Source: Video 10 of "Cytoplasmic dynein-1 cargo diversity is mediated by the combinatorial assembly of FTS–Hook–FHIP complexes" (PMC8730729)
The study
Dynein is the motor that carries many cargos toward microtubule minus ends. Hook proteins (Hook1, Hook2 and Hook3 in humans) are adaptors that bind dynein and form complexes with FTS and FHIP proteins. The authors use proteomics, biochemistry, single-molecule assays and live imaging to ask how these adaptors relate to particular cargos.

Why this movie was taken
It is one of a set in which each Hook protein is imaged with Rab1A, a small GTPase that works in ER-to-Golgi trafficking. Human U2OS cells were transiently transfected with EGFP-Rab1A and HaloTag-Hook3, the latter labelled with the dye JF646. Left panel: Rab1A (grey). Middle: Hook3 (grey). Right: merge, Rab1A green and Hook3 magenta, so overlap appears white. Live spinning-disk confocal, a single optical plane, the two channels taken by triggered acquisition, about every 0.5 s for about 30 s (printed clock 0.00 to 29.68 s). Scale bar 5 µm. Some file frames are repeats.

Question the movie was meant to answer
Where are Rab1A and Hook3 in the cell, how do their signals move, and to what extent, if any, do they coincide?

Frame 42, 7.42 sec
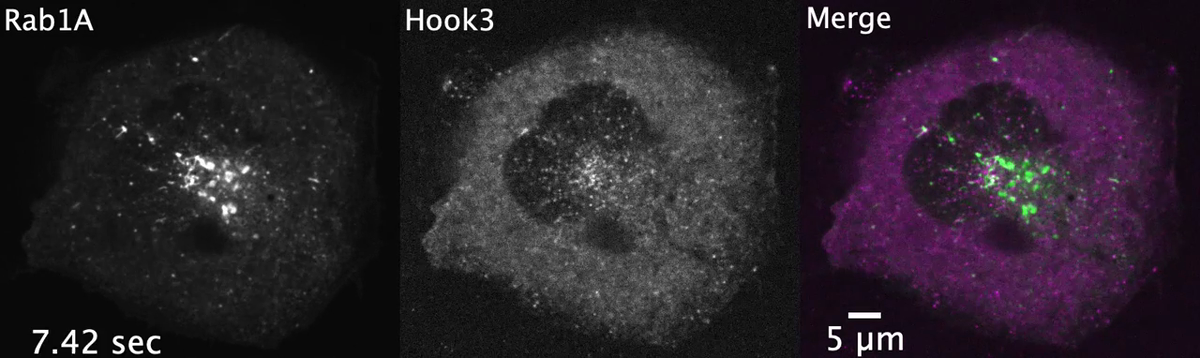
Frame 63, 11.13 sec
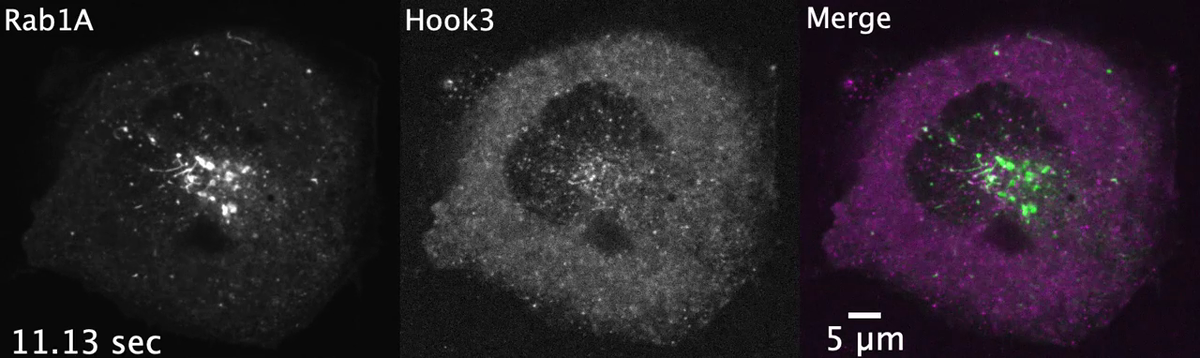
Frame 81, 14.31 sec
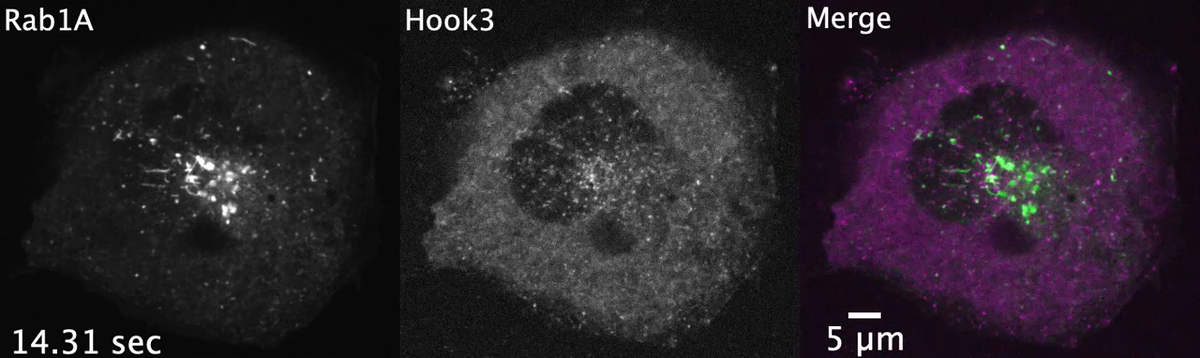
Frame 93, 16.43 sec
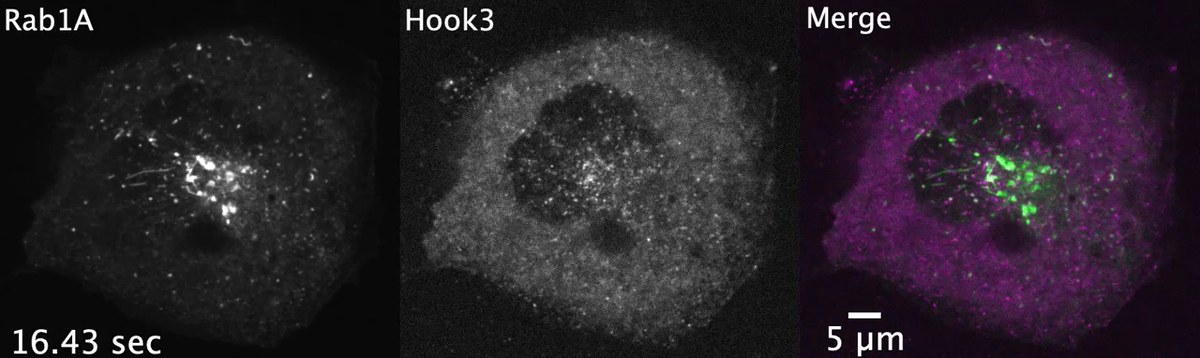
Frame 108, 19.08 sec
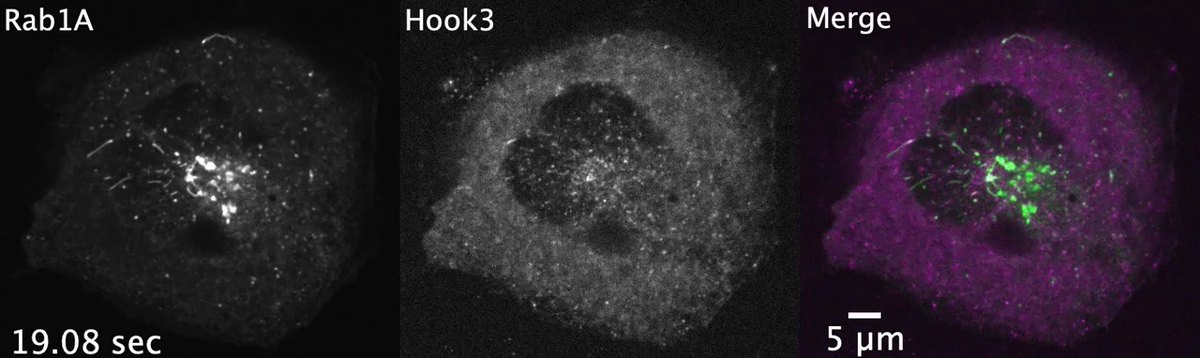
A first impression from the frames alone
Several Rab1A tubules appear together, detach within a second or so and extend outward with little Hook3. Seen: only short stubs lie there until about 10.6 s. Several long tubules are distinct at 11.13 s, two lose contact with the cluster at about 13-14 s, and pieces travel outward to 18.5 s. Hook3 is sparse along most of them, unlike tubules near the nuclear edge and outer margin. The near-synchrony suggests a shared trigger, such as a burst of tubulation, coordinated fission or a shift of the membrane toward the focal plane. The Hook3 difference suggests two carrier classes, for example newly formed export tubules and carriers that have since acquired adaptor.

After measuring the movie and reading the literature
Two Rab1A tubules bud; Hook3 varies continuously
In one human cell, two long tubules marked by the trafficking protein Rab1A grew from the central cluster, came loose after one to three seconds and partly moved outward; they carried little Hook3 while new, but tubules across the cell vary continuously in Hook3, so neither a shared trigger nor two kinds of carrier is shown.

Rab1A marks membranes shuttling between the ER and the Golgi; Hook3 can link such membranes to dynein. The first reader saw several Rab1A tubules appear together, detach quickly and leave with little Hook3, and suggested a shared trigger and two carrier classes. Two tests the claim needs come first. Births could not be counted reliably, so synchrony is untested. The class test was run and came out against the claim.

What is seen: in one cell, two long tubules extend over the nucleus between 10.6 and 12.2 s. Both have stubs earlier. The upper one stays attached about 2-2.7 s, separates by 13.8 s, and its tip moves outward at 1.5 µm/s. It more than doubles in length as its brightness falls in proportion (one tubule, hand-set ends), as if drawn out or unfolded in plane. The lower one fragments; the one piece followed goes out, pauses and returns to the cluster. So this is not simply export.

Hook3 was first measured against local shifted paths, giving 0.09-0.27 per unit Rab1A on the fan against 0.47-0.54 on two other tubules. Reading the same paths at other times is stricter, because stationary Hook3 dots lie along the way. It leaves 0.05 and 0.06 on the upper tubule until 18 s, neither above its null; 0.22 on its later remnant; 0.29 on the lower fragment; and 0.48 and 0.49 on the comparison tubules. Thus 'little Hook3' holds for the young upper tubule, not for every piece of the fan.

Across 30 automatic tracks in this cell, corrected Hook3 varies continuously from -0.10 to 0.48. Tracks touching the cluster are not poorer than the rest (medians 0.26 and 0.18, p 0.58). Two classes are therefore not supported. A gain of Hook3 after detachment fits the upper tubule, but that is one tubule.

Timing alone proves little: with 3, 5 or 8 random births in thirty seconds, a pair falls within one frame interval in 11, 31 or 66% of simulations. Tubule length fluctuates no more than in the Hook1, Hook2 and control movies. No global focus change occurs, though local depth movement at 10.6-11.1 s remains possible.

The paper says Hook3 partially colocalises with Rab1A tubules, and Fig. 6D projects this very cell. The nearest paper opened describes Rab1 tubules that protrude, pinch off and move both ways. What is left as new is only per-tubule Hook3 amounts in one cell. Fission, motor and membrane identity are untested.

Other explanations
(a) Shared trigger or burst, about 7%. For: 2 tubules within about 1 s. Against: stubs earlier; chance often suffices; tubule-length variation is no larger (CV 0.35) than in Videos 8, 9 or the Video 12 control (0.46-0.49).
(b) Existing tubules moving into focus, about 15% for the sudden appearance. For: single plane; T1's tip jumps about 20 px in one interval onto a stationary spot. Against: no global focus change; continuous stubs; later length x brightness is conserved (1 tubule).
(c) Two carrier classes, cluster-born being Hook3-poor, about 6%. For: T1 against T3 and T4. Against: continuum in 30 tracks; cluster-touching tracks are not poorer (0.26 against 0.18, p 0.58); the T2 fragment from the fan reaches 0.29; T4 touches the cluster late yet is rich.
(d) Tubules gain Hook3 with age or distance, about 15%. For: corrected T1 goes 0.05, 0.06, 0.22, which reverses my earlier argument against it. Against: uncorrected T1 falls again (0.27 to 0.13); 1 tubule; dim remnant over changing background.
(e) Direction sets Hook3. For: T4 moves inward. Against: T3 is rich while lengthening outward and while shortening. Undecided.
(f) Bleed-through: rejected, since the brightest Rab1A blobs are not matched in Hook3.

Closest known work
Nearest: PMC6182704 (opened in passages): GFP-Rab1 on dynamic long tubules that protrude, pinch off and move both ways. Same behaviour; no Hook3. Left as new: only per-tubule Hook3 amounts in one cell.
PMC8730729 (opened; source): same cell, partial overlap; no per-tubule measurement.
PMC4834429 (opened in passages): Rab1A tubules, bidirectional and microtubule-dependent; no Hook3 imaging found.
PMC4021352 (opened in passages): dynein and kinesins shape ER-to-Golgi carriers; VSV-G, no Rab1A-Hook3 imaging found.
PMC4530959 (opened in passages): Golgi-to-ER tubules under brefeldin elongate, retract and need PKA for fission; drug-treated.
PMC12152161, PMC11996680, PMC6584639 (search abstracts only): Hook3 also recruits the plus-end motor KIF1C, so outward motion does not predict its absence.

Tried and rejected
My first claim that Hook3 on free T1 is 'low but real' used independent spatial nulls per frame; the time-shift null gives p 0.15, so it is withdrawn. My argument that the oldest remnant has least Hook3 also fails under that null. A class split, suggested by 2 against 2 tubules, was tested on 30 tracks and not found. Automatic ridge components were noisy near the cluster. No focus or drift event. No exceptional burst in tubule length. A Hook3 streak near T2 at frames 57-69 follows a different line and was not counted. Birth counting failed because the tracker misses the fan's attached phase.

